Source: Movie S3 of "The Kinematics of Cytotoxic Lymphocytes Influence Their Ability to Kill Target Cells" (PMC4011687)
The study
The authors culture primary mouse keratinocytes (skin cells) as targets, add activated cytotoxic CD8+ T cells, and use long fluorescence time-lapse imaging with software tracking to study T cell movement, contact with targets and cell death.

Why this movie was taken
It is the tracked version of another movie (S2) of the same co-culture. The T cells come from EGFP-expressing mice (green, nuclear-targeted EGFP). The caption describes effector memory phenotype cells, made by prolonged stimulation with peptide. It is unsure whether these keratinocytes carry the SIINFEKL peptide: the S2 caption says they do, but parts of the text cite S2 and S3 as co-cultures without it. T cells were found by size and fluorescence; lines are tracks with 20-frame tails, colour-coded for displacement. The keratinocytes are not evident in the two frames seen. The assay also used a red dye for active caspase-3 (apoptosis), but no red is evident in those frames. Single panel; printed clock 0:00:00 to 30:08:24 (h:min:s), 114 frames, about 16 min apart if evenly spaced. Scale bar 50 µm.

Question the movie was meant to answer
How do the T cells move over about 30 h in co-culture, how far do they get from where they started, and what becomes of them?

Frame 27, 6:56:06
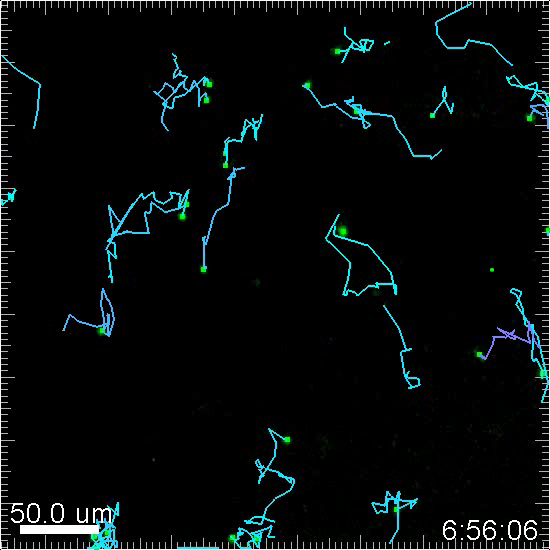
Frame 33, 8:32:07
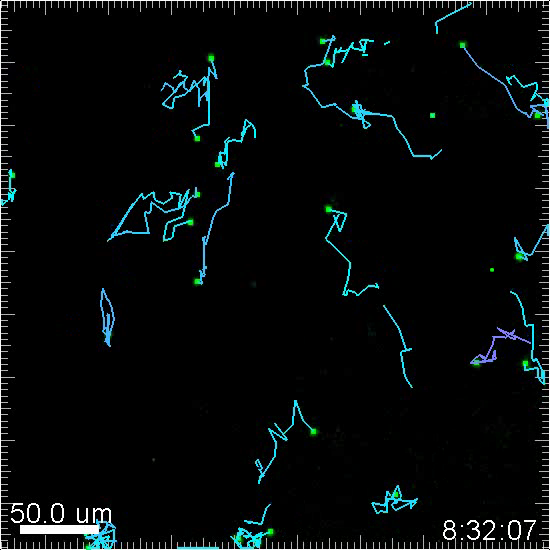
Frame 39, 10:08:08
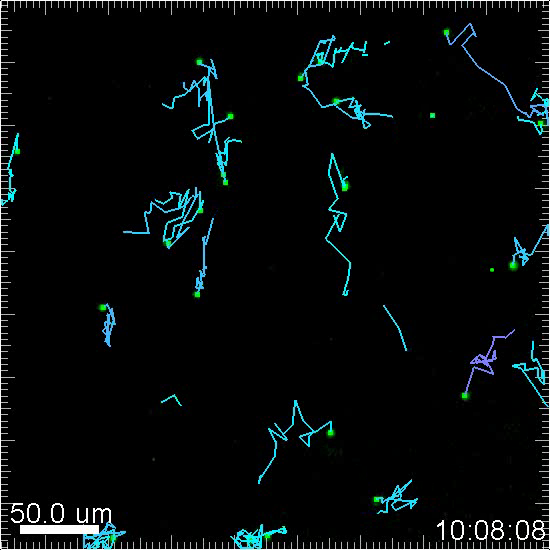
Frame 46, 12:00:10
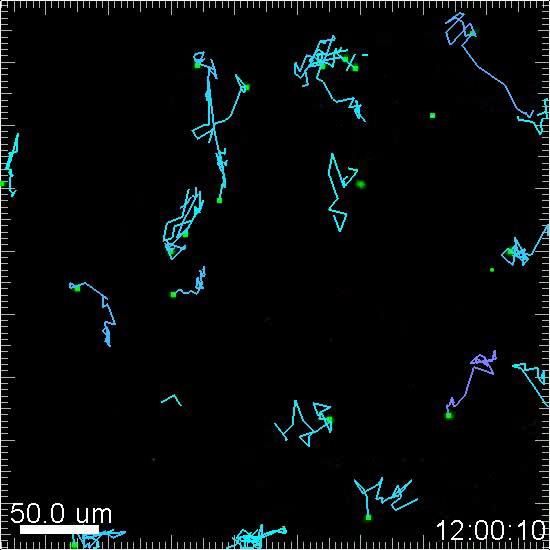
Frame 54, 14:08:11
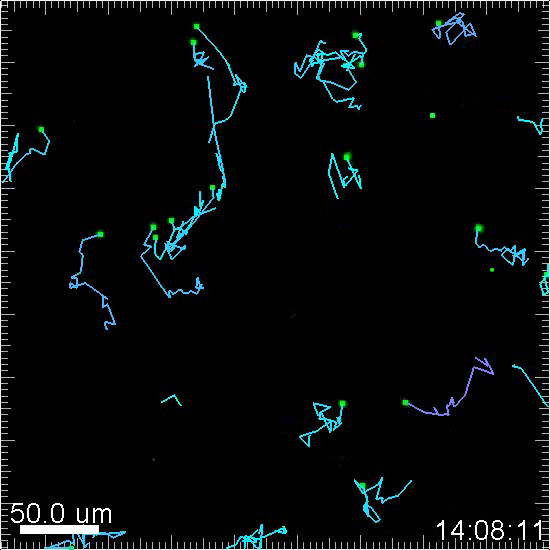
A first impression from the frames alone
A T cell holds one keratinocyte for about nine and a half hours, lets go, re-engages and releases it, with no caspase-3 in the target. This movie shows the cell confined near the centre. S2, as noted, shows contact from 6:08 to 15:44, a gap until about 17:20, renewed touch by 17:36 and final release near 19:12, with the target caspase-3 negative throughout. In other systems lytic contacts usually resolve in minutes to a few hours, so contact this long without death is unusual. It could be adhesion without cognate peptide, sub-threshold recognition, an exhausted or degranulated T cell, or a resistant keratinocyte. Returning to the same cell suggests a local attraction, but one case could be chance.

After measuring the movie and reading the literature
T cell stays with live cell without killing
In one pair, a killer T cell stayed beside the same moving cell for about nine and a half hours, after an earlier bout the first reader missed and before a later one, and the partner showed no cell-death signal while together; because the paper reports average attachments of about 21-23 hours before keratinocytes die, the length alone is not remarkable.

The main limits first: whether these targets carried peptide, what kind of cell the partner is, and whether the two were physically attached cannot be tested here, and this is one pair.

Within that pair, the observation is real. The tracked movie hides the partner, but the raw companion S2 runs on the same clock. From 6:08 to 15:44 the T cell and a rounded, phase-bright cell lie a median 8.8 um apart, under 14 um in 36 of 37 frames; they separate to 20-38 um, rejoin by about 17:36 and part near 19:12. They were also together from time zero to about 3:44, which the first reader missed, then up to 48 um apart. Keeping the partner's identity through that first gap relied on following it by eye.

No caspase signal is seen in the partner while they are together, although a dead clump is clearly redder at 4 of 4 time points. A red body touching it looks like a dead T cell. After release the partner becomes irregular in shape, keeps moving, stays non-red to about frame 92 and is lost, so its final fate is unknown.

'Holds' is too strong. The T cell shifts around the rim and the two move together, the T cell 68 um net and the partner 46 um; which leads is untested. Of two reunions, the first was mostly the partner wandering back, so attraction is weakly supported. The partner moves faster than the authors say keratinocytes do, and may be a contaminating leukocyte; that is inference.

Is the contact unusually long? The source paper, the nearest work I opened, reports death on average 21 h after attachment and plots mean attachments of about 23 h with peptide and 4 h without. With peptide, 9.6 h without caspase is within range. Two results count against calling it wholly ordinary: these prolonged-stimulation T cells kill faster, reaching half of maximal killing at about 12 h and killing about 85% of targets, and the caption speaks of rapid death; and if peptide was absent, as the Results text says, the bout exceeds the average. S1 and S5 each show a long contact by eye. I did not measure how common such contacts are.

Survived contacts are common between T cells and tumour cells, and perforin-deficient T cells leave keratinocytes alive after short contacts. What remains as new is a single example of repeated, long, apparently non-lethal contact, of modest interest without peptide status, partner identity or more cases.

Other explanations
1. Slow cognate attachment ended before the lethal point (about 0.2). FOR: slow kinetics in the paper; caption says peptide. AGAINST: PS cells kill faster (Fig 6C); partner non-red when last followed.
2. Partner is a leukocyte (macrophage, Langerhans or dendritic-like) rather than a keratinocyte (about 0.4; overlaps with the best reading). FOR: small, changeable shape, steps up to 24-26 um per 16 min, while the paper says keratinocytes moved minimally. AGAINST: no marker; the paper mentions no such cells; a loose keratinocyte or fibroblast could look similar.
3. Overlap in projection (about 0.1). AGAINST: 36 of 37 frames close, joint movement. No Z data.
4. Stage drift behind the joint movement (under 0.05). AGAINST, by eye only: a red patch at upper right shifts little; drift was not measured.
5. Partner dying without red, or later (about 0.15). FOR: irregular form in frames 74-82. AGAINST: it keeps moving.
6. Exhausted or degranulated T cell, resistant target: not testable here.
7. Local attraction: weak; of two returns, one was mostly the partner's.

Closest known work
PMC4011687 (source, opened): nearest. Same assay, attachments averaging about 21-23 h before death. Differs: I found no description of a long contact that ends with both cells alive.
PMC5814191 (opened by passages): related keratinocyte assay; 13.3 h attachment before killing E7 keratinocytes (18.4 h for perforin-deficient T cells); perforin-deficient T cells also make many contacts under 60 min and detach without killing. Differs: those non-lethal contacts are short.
PMC8410835 (opened by passages): 60-70% to over 90% of individual T cell-tumour cell conjugations were survived by the target. Same: non-lethal contact is common. Differs: tumour targets; in vivo contacts mostly short.
PMC6440485 (search opening only): T cell-dendritic cell contacts in skin lymphatics; a lead, not a test.
Left as new: one pair with repeated, many-hour, apparently non-lethal contact.

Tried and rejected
The first partner tracker jumped onto the T cell in frames 15-24 and its printout was cut; I masked the T cell and red bodies and seeded by hand. One script returned no output. A candidate second case at the right of S2 had no clear single partner. A search for antigen-independent T cell/Langerhans co-migration gave no direct match. Not done: contact-duration distribution for all T cells, keratinocyte death count in S2, measured drift correction. I withdraw my earlier wording that the paper never calls keratinocyte killing quick: the S2 caption and Fig 6C go against it. I also dropped 'rides', since who carries whom was not tested.

